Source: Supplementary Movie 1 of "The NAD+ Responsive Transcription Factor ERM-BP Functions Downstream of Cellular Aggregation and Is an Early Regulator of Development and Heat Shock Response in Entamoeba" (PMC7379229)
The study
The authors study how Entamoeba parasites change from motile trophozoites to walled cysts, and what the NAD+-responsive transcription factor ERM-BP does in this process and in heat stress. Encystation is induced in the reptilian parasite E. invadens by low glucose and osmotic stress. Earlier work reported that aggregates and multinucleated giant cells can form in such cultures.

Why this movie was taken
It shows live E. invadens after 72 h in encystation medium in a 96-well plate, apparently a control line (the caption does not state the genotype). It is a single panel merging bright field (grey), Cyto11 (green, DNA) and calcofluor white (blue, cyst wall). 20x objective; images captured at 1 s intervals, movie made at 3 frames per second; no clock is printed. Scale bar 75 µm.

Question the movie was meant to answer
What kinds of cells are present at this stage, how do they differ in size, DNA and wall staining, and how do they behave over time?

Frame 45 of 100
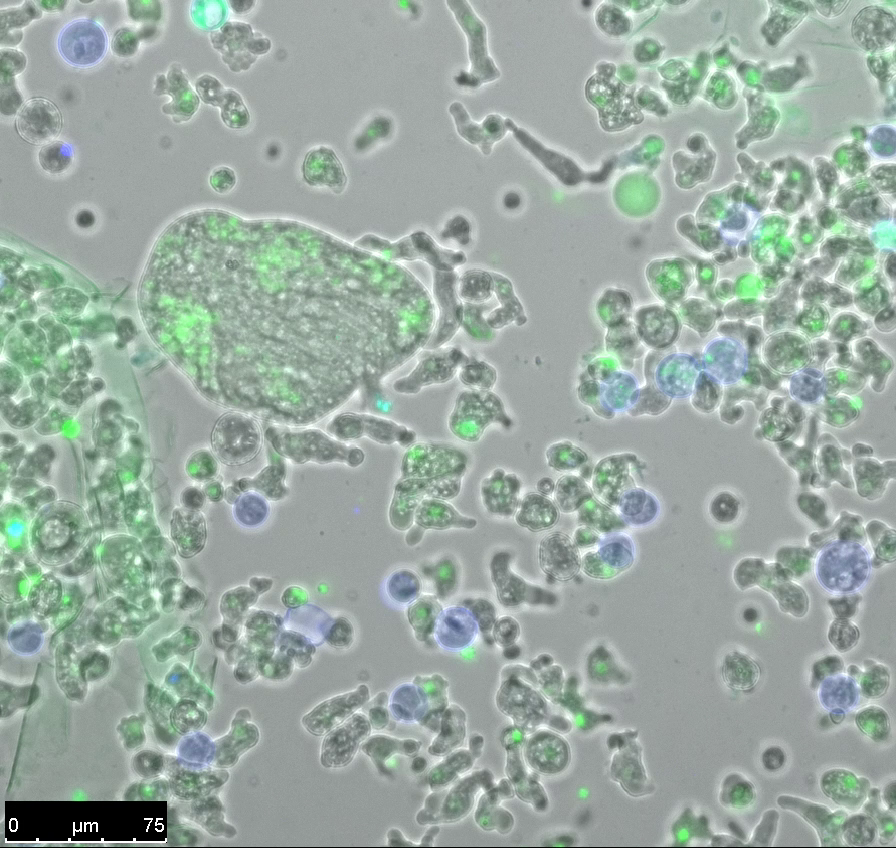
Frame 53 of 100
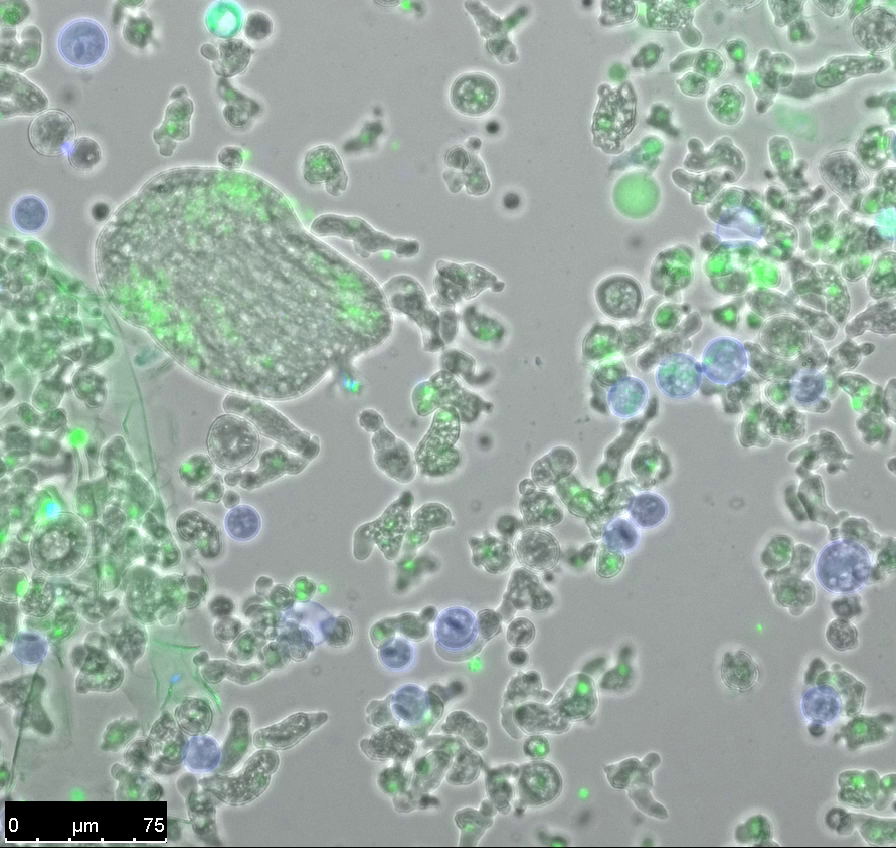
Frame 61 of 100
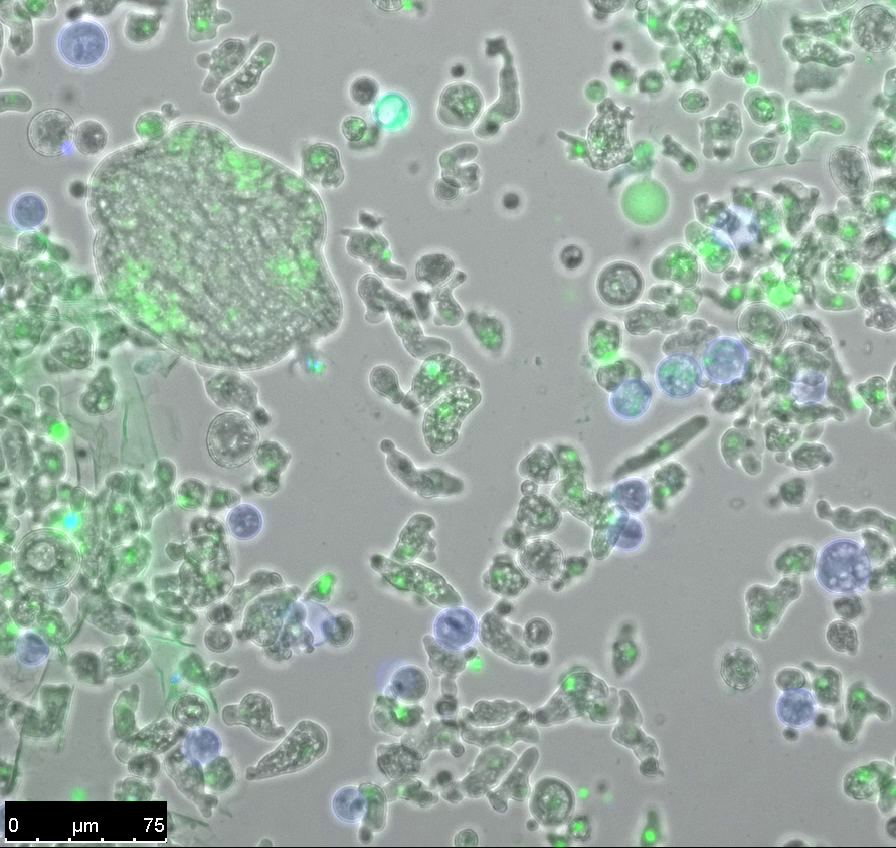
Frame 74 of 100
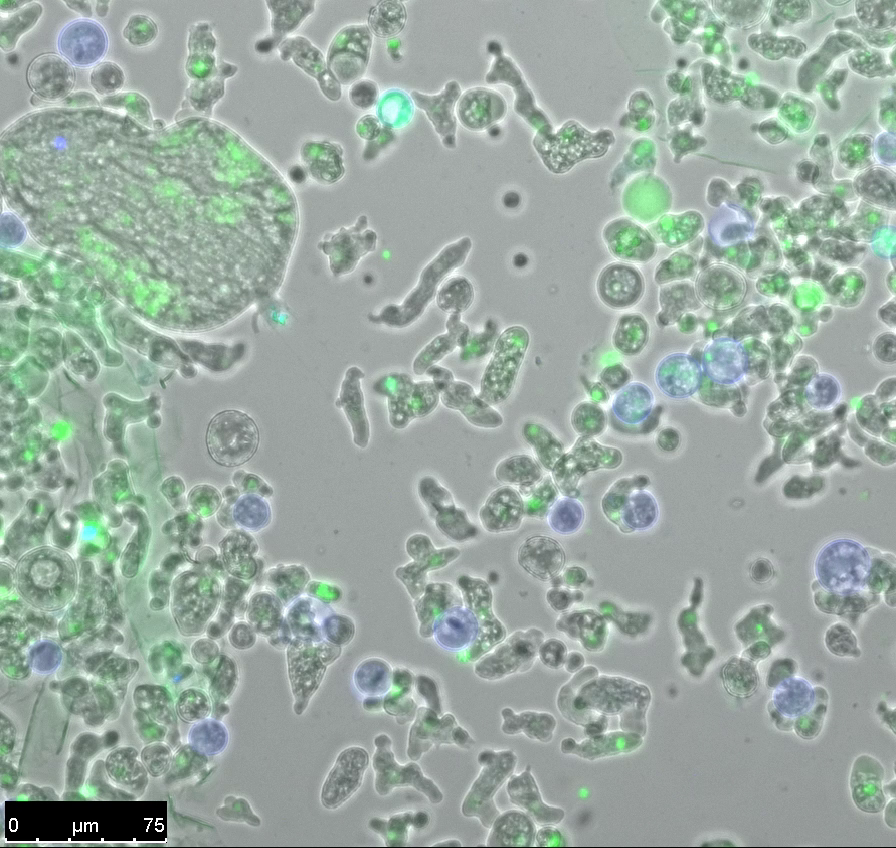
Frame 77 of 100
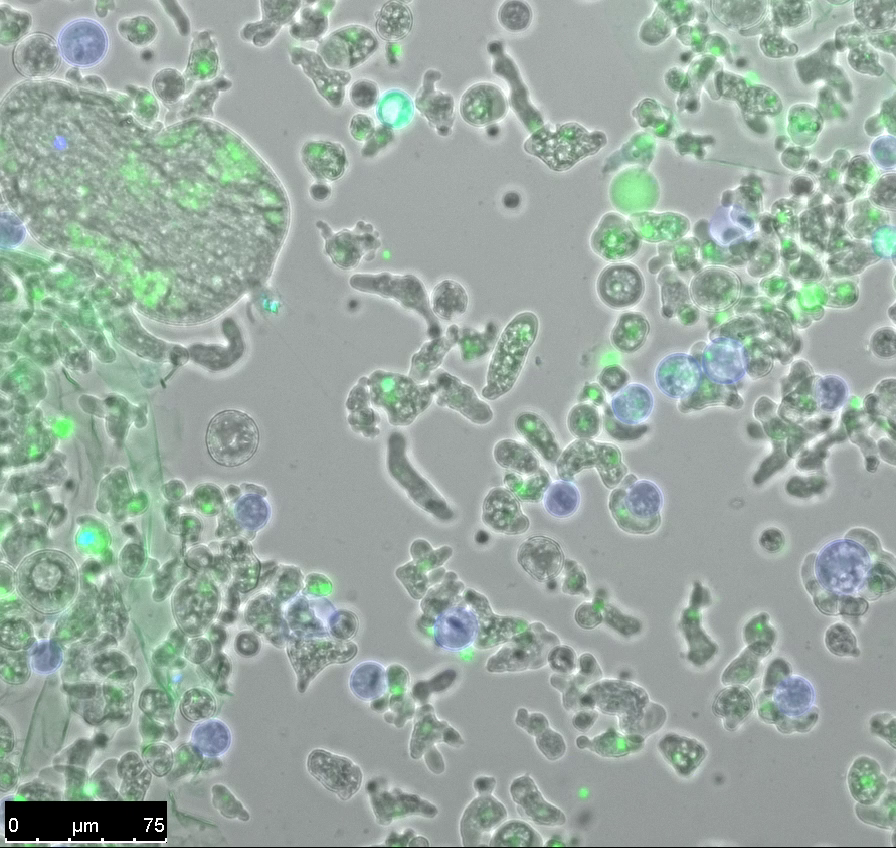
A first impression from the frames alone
A round calcofluor shell empties, is probed by lobes from outside, and is refilled until it looks like an occupied cyst again. Seen: the granular, Cyto11-spotted content fills the outline up to about frame 40. It draws aside around frames 43-46 and is mostly gone by 51-54. Dark lobes enter and leave during 60-83, and the outline is filled again by 88-91. By frame 100 a pale gap has reopened. The calcofluor outline stays near-round throughout. Established: chitin walls open on one side occur at low frequency in this species. Inference: amoebae use the same opening repeatedly. Either the original occupant never sealed its wall, or neighbours pull material out and then shelter in or scavenge the shell. A single snapshot at frame 1 or 91 could count it as a cyst.

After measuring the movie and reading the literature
An unsealed cyst shell empties and fills again
In one of six wall-stained bodies followed in a culture of the parasite Entamoeba invadens, an amoeba leaves a round shell, which stays mostly clear for about 35 frames and then fills again, probably by an amoeba going in, so that a snapshot could count it as an occupied cyst.

Encysting Entamoeba build a chitin wall, and calcofluor-positive round bodies are often read as cysts. One of six such bodies followed here, about 21 µm across and inside a dense aggregate, empties and fills again. It is a single event, and the decisive test, a z-stack, does not exist for it.

From frames 5 to 36 the shell holds a granular amoeba with bright Cyto11 bodies. The brightest spot moves with the shell as neighbours push it about (r = 0.97-0.98), so I take the cell to be inside. From about frame 37 a smooth gap opens on one side. The DNA crosses the rim at about frames 41-47, into a body continuous with the outside. The dark area falls from 0.79 to 0.09 by frame 55 and Cyto11 falls to the level of closed cysts, while the outline keeps its radius. Three closed cysts in the field stay full. I regard the emptying as real.

The first reader's sequence holds with corrections: the shell already has a gap at frame 1, emptying starts earlier than stated, and four corrupt frames hide part of the refilling.

The main danger is overlap. A nearby closed cyst is crossed by amoeba lobes, looks almost clear at frames 56-70, and emerges still full. Lobes over the focal shell at frames 56-77 therefore cannot all be called probing. For the later filling, a lobe with its own DNA spot appears within the outline at frame 80 and grows, the spot staying within 0.82 radius through frame 94. Material crosses the rim in 0.27 of directions, close to 0.20 for the original occupant and well below 0.61 during leaving. But a closed cyst under lobes gives 0.29, so this test does not settle the matter. Re-entry is more likely than not. Which cell returned, why the first left, and where the opening lies are untested.

A second, never-sealed shell loses and regains part of its content. Video 2 has a broken shell with amoebae pressing into it, but no full cycle.

The source paper uses these movies for giant cells; Figures 2 and 5 and the passages read do not mention this. Pot-like open walls, with or without cells, are known in untreated E. invadens and attributed to amoeboid movement inside a loose wall (PMC8552601). Partial walls are known too (PMC10818507). So the open wall is ordinary and its emptying an expected step, here seen live. What I did not find in print is a shell filling again. The message is modest: at least one calcofluor-positive body here was a shell with changing content.

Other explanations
(1) Amoebae only pass over or under a wall. Real in this movie: a closed cyst at about (816,390) falls to a dark fraction of 0.18 at frame 64, then comes free and still full. So clear phases and dark lobes alone prove nothing. On the focal shell some lobes are overlays, e.g. the green cell at frames 46-56, and many 'probing' lobes at 56-77 may be (rim crossing 0.56). For the first occupant, co-movement and the ordered exit speak against it, under 10%. For the refill about 35%.
(2) The occupant contracts but stays inside. Frames 50-55 and 67-68 leave dark fractions of 0.09-0.17, with the spot having crossed the rim. About 5%.
(3) Neighbours pull out or eat the occupant. Not excluded, since the body outside could be a neighbour; about 15%.
(4) Normal excystation. Unlikely in 72 h encystation medium and unlike the dim, still, closed cysts; about 5%.
(5) Bleaching, focus, or spliced or repeated frames. Isolated closed cysts are steady and frame differences are uniform apart from corrupt frames; about 2%.

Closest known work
Nearest: PMC8552601 (opened), pot-like chitin walls in E. invadens. Same: they occur in untreated cultures at low and falling frequency; pot-like walls are found with live cells, dead cells or no cell; the authors presume amoeboid movement of the encysting cell inside a loose wall forms them. Differs: cells sampled at time points; the passages read follow no cell leaving and no refilling. Left as new: seeing one occupant leave, and one shell filling again.
PMC10818507 (opened in part): partial walls as intermediates, about 20% of cells up to 20 h, then about 5%; calcofluor-positive cells outnumber detergent-resistant ones early on. Same: chitin label does not equal a sealed cyst. Differs: no leaving or re-entry in the passages read.
PMC6079502 (opened in part): live giant cells and calcofluor cysts in aggregates; no emptied shells in the passages read.
PMC2698119 (not opened, abstract): wattle-and-daub wall model.
Searches on excystation, re-entry and abandoned shells found no match, within openly licensed papers only.

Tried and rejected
Blue-minus-red thresholding joined the shell to green neighbours; replaced by a circle fit with bleed-through removed. The brightest green pixel in the disc jumped to neighbours after frame 44; replaced by local spot following, still ambiguous after 47. Dark fraction alone was rejected as proof, because a closed cyst under lobes dips to 0.18. Window texture did not separate empty from occupied (the emptied shell is as textured as the full one, 6.5-9.3 against 7.2-8.5), and inside-versus-outside correlation around the rim did not separate inside from overlay. A rim gap was not resolved. The rim-crossing test marks leaving and probing, but a lobed-over closed cyst (0.29) equals the refill (0.27), and an ordinary closed cyst reaches 0.26.

